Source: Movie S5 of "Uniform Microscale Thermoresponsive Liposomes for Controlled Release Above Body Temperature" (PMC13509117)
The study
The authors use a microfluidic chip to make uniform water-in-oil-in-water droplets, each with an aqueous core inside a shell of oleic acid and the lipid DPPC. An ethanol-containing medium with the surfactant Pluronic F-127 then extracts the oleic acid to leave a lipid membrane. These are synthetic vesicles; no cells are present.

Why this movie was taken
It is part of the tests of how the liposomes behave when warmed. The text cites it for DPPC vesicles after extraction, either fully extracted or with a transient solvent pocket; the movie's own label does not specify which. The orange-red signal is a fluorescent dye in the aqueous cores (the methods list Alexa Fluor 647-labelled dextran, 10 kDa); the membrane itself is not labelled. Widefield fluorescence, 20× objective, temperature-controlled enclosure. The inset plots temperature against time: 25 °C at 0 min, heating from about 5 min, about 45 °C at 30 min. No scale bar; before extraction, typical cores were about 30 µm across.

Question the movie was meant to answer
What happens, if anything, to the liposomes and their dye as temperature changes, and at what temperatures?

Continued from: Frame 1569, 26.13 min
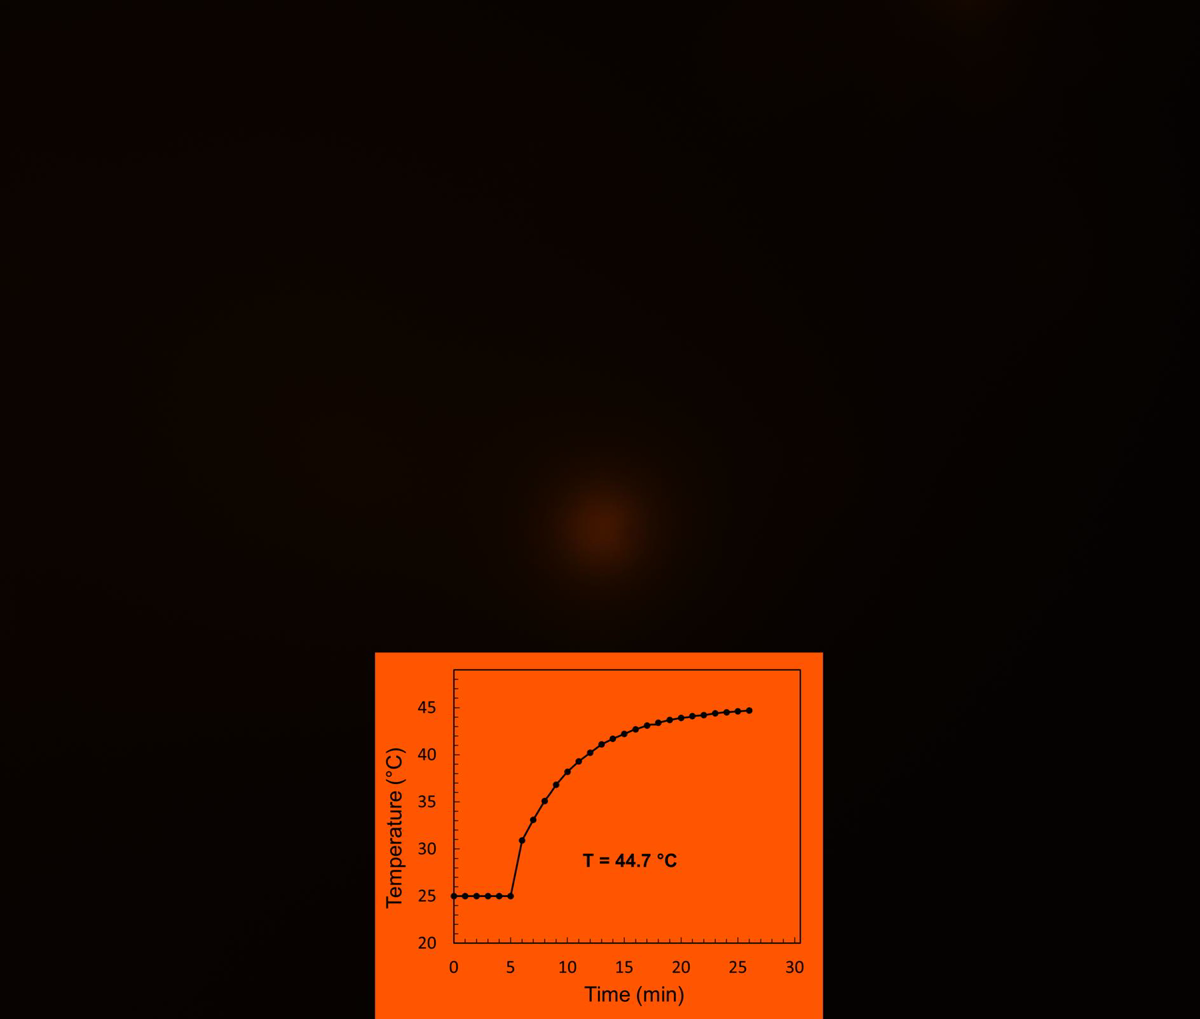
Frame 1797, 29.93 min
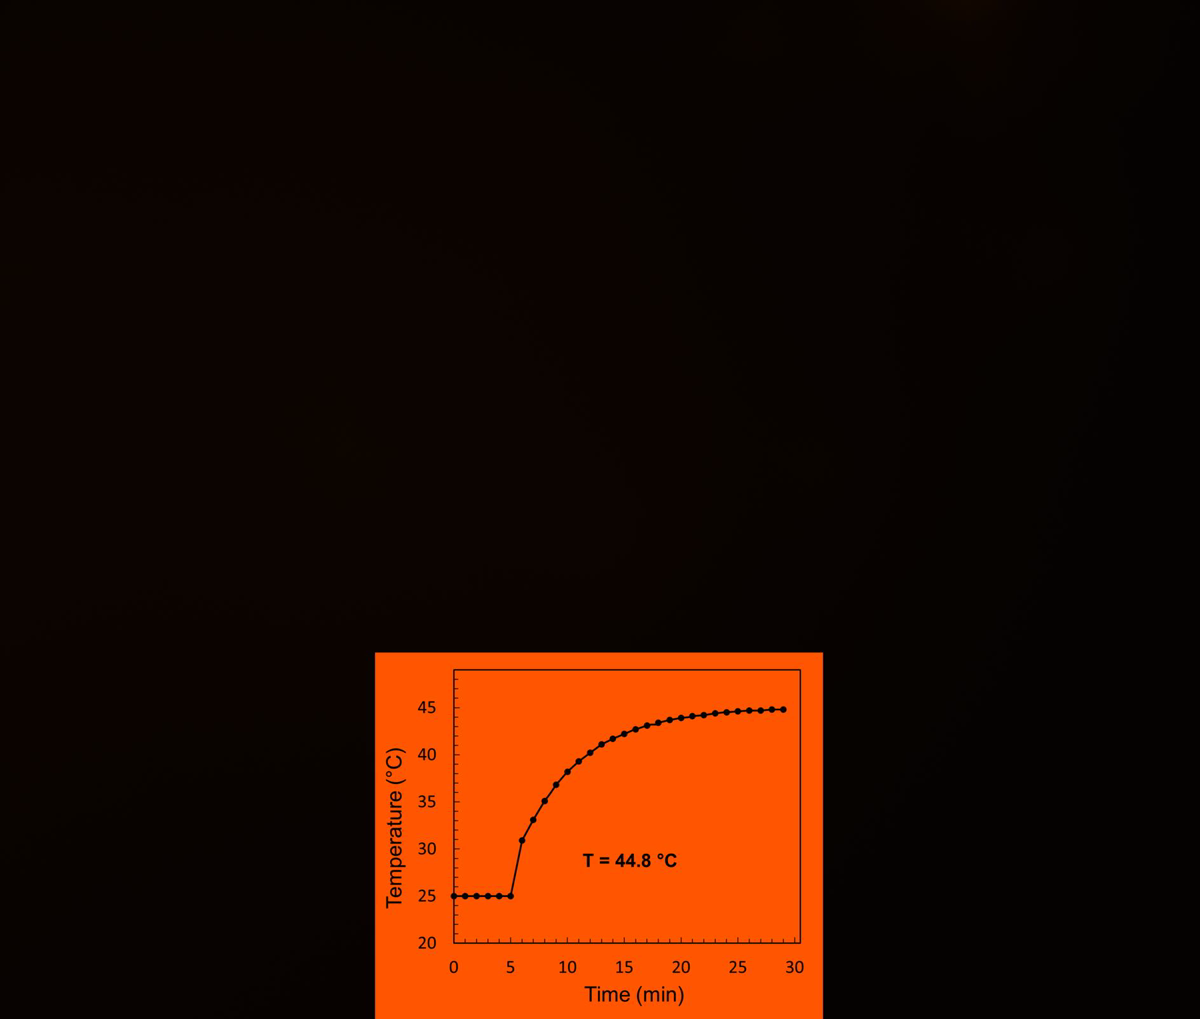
The last vesicle finishes emptying, and none of the seven in view still holds its dye. Its cloud falls to a barely detectable broad glow by 26.77 min and merges into the background by 27.40 min. Over its first 8 s it widens at an apparent 28-30 µm² per second if the cores are 30 µm across, while its peak falls as its area grows, as for dye released almost at once and then diffusing freely, which supports a wide opening or collapse. The weak central glow at 26.77 min could be a little dye briefly held back. No dye-filled core re-forms, but emptied membranes could remain unseen because they are unlabelled.

Nothing further happens to the seven as the reading levels off at 44.8 °C, since no sealed vesicle remains among them to respond. All seven held through the 25 °C baseline, one failed at 35.9 °C and six between about 42.6 and 44.7 °C. Release is thus mostly abrupt and individual, and largely above pure DPPC's melting point. Melting probably makes the membranes easier to open, while residual solvent or defects may set when each fails; neither was seen directly.

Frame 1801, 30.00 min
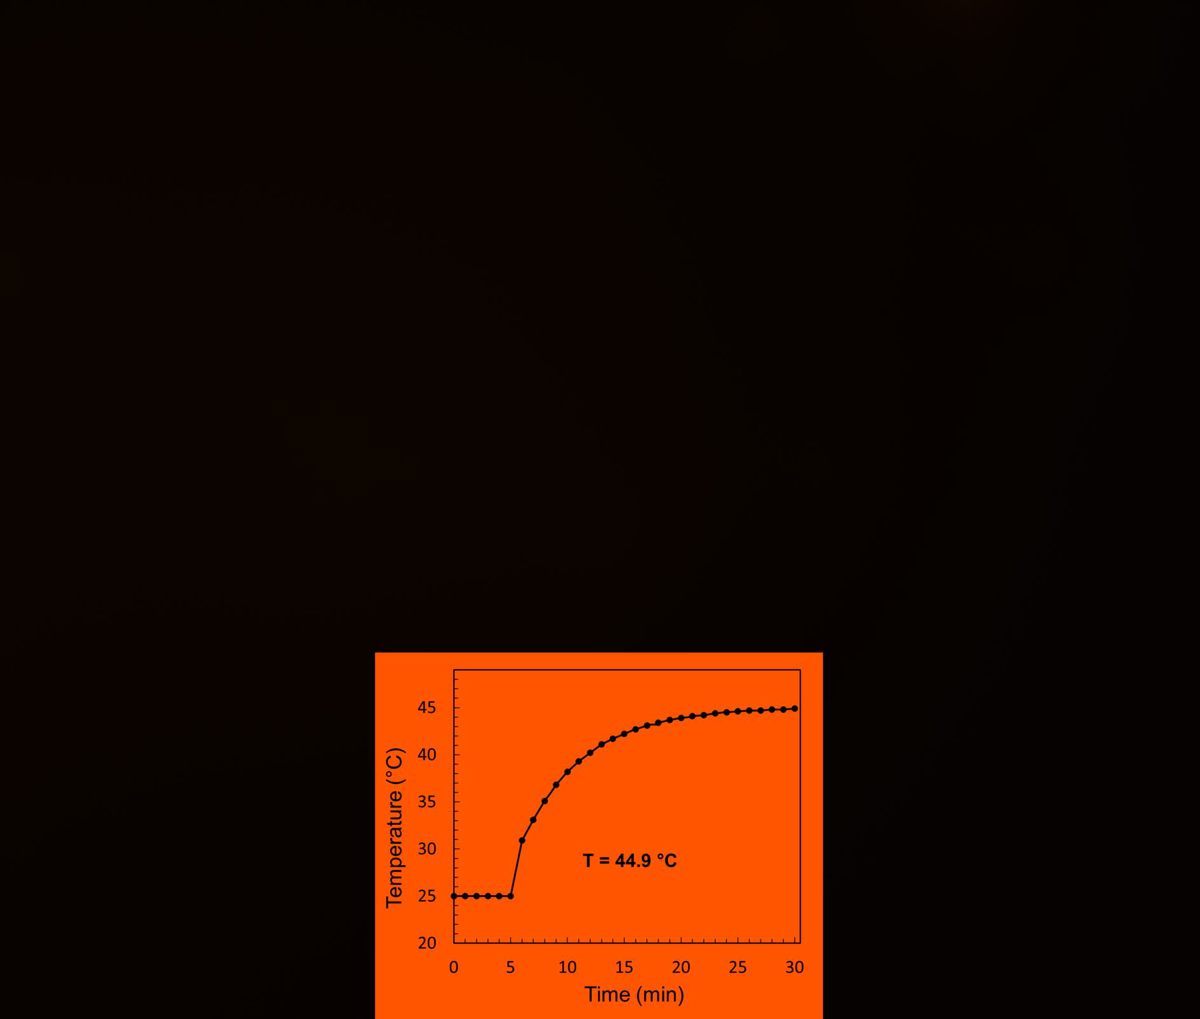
The seven vesicles do not visibly change in these last four seconds: no dye-filled core remains or re-forms among them, and the final reading is 44.9 °C, nearly level with the minute before. The released dextran has spread too thinly to detect. A faint glow at the upper edge of the field is not a late arrival: it has been there since the start, has drifted the way the vesicles did, and has faded gradually to about a third of its early strength without the sudden collapse that marks every rupture. Clouds from opened vesicles vanish in about a minute, so an eighth vesicle just outside the view probably still holds dye, at the same temperature. It cannot be seen whole, so the count applies only to the seven followed here.

The dark field shows that the cargo is lost, not that the lipid is gone. Opened membranes could persist as resealed, empty vesicles or collapsed lipid, unseen without a membrane label. The movie also ends without cooling, so it cannot show whether returning to the gel phase would restore a seal. Holding similar vesicles at about 38 °C and 43 °C, with the membrane labelled, would help separate melting from time and residual solvent.

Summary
Each vesicle is an aqueous core holding dye, presumably the 10 kDa dextran, behind an unlabelled DPPC membrane; core fluorescence therefore reports sealing. All seven vesicles kept their dye through the 25 °C baseline (0-5 min) and warming to about 35 °C (8 min). The uppermost opened at 8.53 min, at 35.9 °C. The other six crossed 41 °C, where pure DPPC melts, without opening wide; one dented briefly at 13.13 min and recovered.

Failures then came singly: 15.80 min (42.6 °C), 17.40 min (43.2 °C), 17.87 min (leftmost, 43.2-43.4 °C), about 20.65 min (44.0 °C), 23.80 min (44.5 °C) and about 26.1 min (44.7 °C). Openings were abrupt and mostly one-sided; some cores contracted around a lasting hole and emptied over a minute, others were gone within seconds. Sealed cores also dimmed together, to about 45% by 26 min, the loss quickening from about 1% to 4-5% of the remaining signal per minute on warming; bleaching or a slow shared leak could explain it. By 27.40 min no filled core remained in view. Probably, melting makes the membrane easier to open, while individual defects or residual solvent help set when it does.

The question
Warming was followed by dye loss from all seven vesicles followed: one at 35.9 °C and six between about 42.6 and 44.7 °C. The movie answers what happens and at which readings clearly, but why only partly. Frames at 0.00 and 5.07 min show the sealed baseline, 15.73 min shows six vesicles intact at 42.2 °C, 20.73 min shows one leaking beside two sealed, and 30.00 min shows none of the seven left. A glow at the field's upper edge persists throughout, so an eighth vesicle outside the view may have stayed filled. Most release follows pure DPPC's melting point, but with delays and one exception close to its rippled-gel transition (35.6 °C; oleic acid lowers both transitions, PMC6214938). There is no constant-temperature or unheated 30-minute control, no membrane label and no cooling, so melting, elapsed time, illumination and residual solvent cannot be separated.

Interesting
1. The resolved leaks above 42 °C opened toward roughly the same side, also the general drift direction, while the far edge advanced; the uppermost vesicle opened nearly the opposite way at 35.9 °C. One core shrank to three quarters of its diameter and leaked for a minute, whereas electrically opened pores in fluid phosphatidylcholine vesicles usually close in about 50 ms (PMC9710609). The film may be retracting into a rim or solvent pocket. The contraction is clear, the cause a guess. Label lipid and oleic acid, then reverse the flow or rotate the chip.

2. Six failures spread over ten minutes within about 2 °C, and the last vesicle stayed closed 13 minutes beyond 41 °C. Failure may be a random, defect-driven event rather than a fixed threshold. Moderately sure, with few vesicles. Measure survival curves for many vesicles held at 38, 43 and 45 °C, varying extraction time and illumination, which would also show whether the shared dimming is bleaching or a slow leak.

3. One vesicle dented at about 41 °C, recovered within about 20 s and held its dye seven more minutes. A shifting solvent pocket, transient slack or a dark object in front could explain it; confidence is low. Fast brightfield or confocal imaging with a membrane label would distinguish these.

